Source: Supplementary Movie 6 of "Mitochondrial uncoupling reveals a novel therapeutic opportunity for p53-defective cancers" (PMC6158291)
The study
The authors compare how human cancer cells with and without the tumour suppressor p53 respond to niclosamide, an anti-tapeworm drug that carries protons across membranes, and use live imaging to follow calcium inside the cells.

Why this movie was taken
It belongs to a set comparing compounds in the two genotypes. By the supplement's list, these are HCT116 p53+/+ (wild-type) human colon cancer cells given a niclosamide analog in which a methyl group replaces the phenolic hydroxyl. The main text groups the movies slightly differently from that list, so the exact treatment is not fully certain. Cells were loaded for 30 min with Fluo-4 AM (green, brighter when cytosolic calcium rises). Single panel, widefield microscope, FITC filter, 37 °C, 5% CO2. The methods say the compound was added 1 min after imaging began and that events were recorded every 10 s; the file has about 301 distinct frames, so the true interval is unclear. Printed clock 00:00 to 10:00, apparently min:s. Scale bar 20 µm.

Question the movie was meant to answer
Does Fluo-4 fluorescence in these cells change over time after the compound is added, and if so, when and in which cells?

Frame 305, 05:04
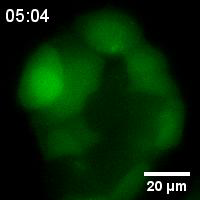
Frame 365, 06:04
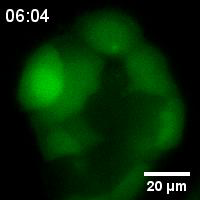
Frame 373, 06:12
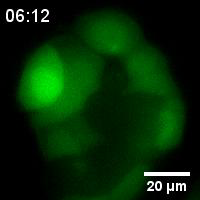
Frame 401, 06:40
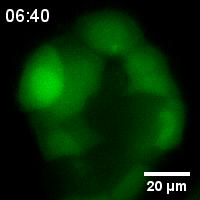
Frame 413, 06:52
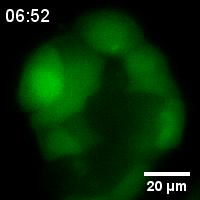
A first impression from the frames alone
The largest calcium event rises slowly and collapses quickly, the reverse of a usual transient. Seen: the signal climbs over about 45 s to a peak near 06:30 and loses most of its height within about 10-14 s. The far-side cell does the opposite, with an 8 s rise and a longer decline. Known: store release normally rises fast because calcium helps open IP3 receptors, and it decays more slowly as pumps work. Inference: a slow ramp with a sharp end could mean gradual entry or leak that shuts abruptly, delayed activation of plasma membrane pumps by calmodulin, or mitochondria suddenly taking calcium up, which would require that they still hold voltage. Two shapes in one island suggest two calcium sources. The core is displayed near the top of the intensity range at 06:16-06:34, so clipping may hide the true peak and its timing.

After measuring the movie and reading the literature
Lopsided calcium pulse, also seen in solvent controls
One cell's largest calcium pulse does climb more slowly than it falls in its upper half, but pulses of the same lopsided kind also occur in cells given only solvent, so nothing here calls for a special mechanism, and the cause of the shape cannot be tested from this movie.

What cannot be tested comes first. The proposed mechanisms need pump, influx or mitochondrial readouts, and none were recorded. My own test of overlapping releases was undecided: a plain ramp fits the core best, two pulses fit the upper cell best, and two pulses also win for a simple control pulse.

What is seen: in one cell, Fluo-4 climbs by about half over 46 s, peaks at 06:30 and loses 72% of its height in 14 s. The peak is not clipped (maximum 252), the touching neighbour stays flat, the gain is even across most of the cell and drift is a pixel or less. The signal therefore behaves like calcium, not focus.

The shape is partly as described. The climb is uneven, with a steep 10 s step and a 10 s pause. Its steepest rise and its fall overlap within noise, 4.3 and 4.8 per second, although the fall is steeper in 85% of noise draws. At half height all four tiles on the cell are slow-up, fast-down, about 24 against 10 s. At quarter height only one of four passes the same 1.5-fold rule. The far-side cell was called the opposite, but its main pulse is symmetric, 8 and 8 s. The case for two calcium sources falls away.

Does it need the analog? A systematic count says no. The strict shape occurs in 9 of 32 region-events in wild-type cells with DMSO, and 5 of 27 in p53-/- cells with DMSO, against 5 of 30 here. Eight of those fourteen control pulses peak near compound addition, which leaves six cleaner ones. Regions share pulses, so these are not independent cells. Against my reading, this movie leans to slow-up pulses at half height (13 against 3 usual) while the DMSO movies lean the usual way (18 against 10, and 11 against 7). The same count recovers the usual quick rise and slow decay in 9 of 12 FCCP region-events, so it can see both.

I favour ordinary, irregular calcium activity with pulses of varied shape, at 0.7. Abrupt end of entry is possible at 0.17; pump or mitochondrial explanations are untested.

The paper plots averages only. Its flat analog line does not resemble this field, where two regions reach +0.9 and +1.15; solvent cells pulse too, so no effect of the analog is shown. Supplementary Fig. 5 has no analog traces. Spontaneous transients in epithelial cells are known, HCT116 oscillates in low sodium, and Fluo-4 can itself provoke spikes in neurons. What remains new is one pulse's asymmetry, a minor point.

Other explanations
(a) Gradual entry or leak shutting abruptly. For: ramp plus exponential fall is the best model in the core; plateaus in M8 (DMSO) end sharply near 550 s. Against: steps of 4/s and 0.08/s within the climb; present without the compound. 0.17; influx untested.
(b) Delayed pump activation or sudden mitochondrial uptake. For: 72% lost in 14 s. Against: a shelf at 404-414 s and second drop at 414-420 s; M4 (DMSO) falls at 11 grey/s, so the rate is not exceptional. 0.08; untested.
(c) Saturation or display clipping. No pixel at 255 in the cell; raw files not seen. 0.01.
(d) Focus, drift, shape. Ratio even over most of the cell, neighbour flat, edges steady within a few px. No calcium-insensitive dye. 0.03.
(e) Addition artefact. Field-wide blip at about 70 s, not 390 s; it does compromise some control pulses at 76-90 s.
(f) Two calcium sources because of two shapes. Far-side event near symmetric. 0.01.

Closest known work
Nearest opened: PMC3640006, HaCaT epithelial cells with slow, repetitive spontaneous calcium transients, measured by amplitude and half-width. Same: spontaneous, cell-by-cell pulses in an epithelial line. Left as new: only the rise-fall asymmetry, in HCT116, with n = 1 large event.
PMC5660277 (opened): HCT116, fura-2; oscillations after lowering external sodium, and mentions oscillations in colon cancer cells. Differs in trigger; no pulse shape in passages read.
PMC2835761 (opened): Fluo-4 AM itself can induce spikes 5-60 s wide in SCN neurons. Same dye; neurons.
PMC4653679 (opened): mesothelial oscillations; mitochondria and membrane flux affect spike width.
PMC6927941 (opened): slow spontaneous events up to 300 s in striatal neurons with store-operated channels; bears on rival (a).
PMC13197774 (abstract only): loss of the mitochondrial uniporter slows clearance; bears on rival (b).
PMC6158291 (opened): source, averages only.

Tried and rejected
Clipping, drift, shape change, duplicate frames and addition artefact for the 390 s event. My first claim, that the climb is a proven staircase of overlapping rises, is withdrawn: model comparison is split and non-specific. A first fit run returned nothing. The hand-picked comparison was replaced by a systematic count; my strong M4 example (40 s up, 12 s down) starts before DMSO was added at 60 s and falls after it, so it is a weaker control than I first wrote. The automatic tile list used bad baselines. Baseline choice matters: the fall to quarter height takes 12-16 s from the post-event level and 24 s from the pre-event level. Positive control: with the same count, the usual quick-up, slow-down form is found in 9 of 12 FCCP region-events at half height; niclosamide 4 of 11 at half and 7 of 11 at quarter height. No direct literature match in searches.

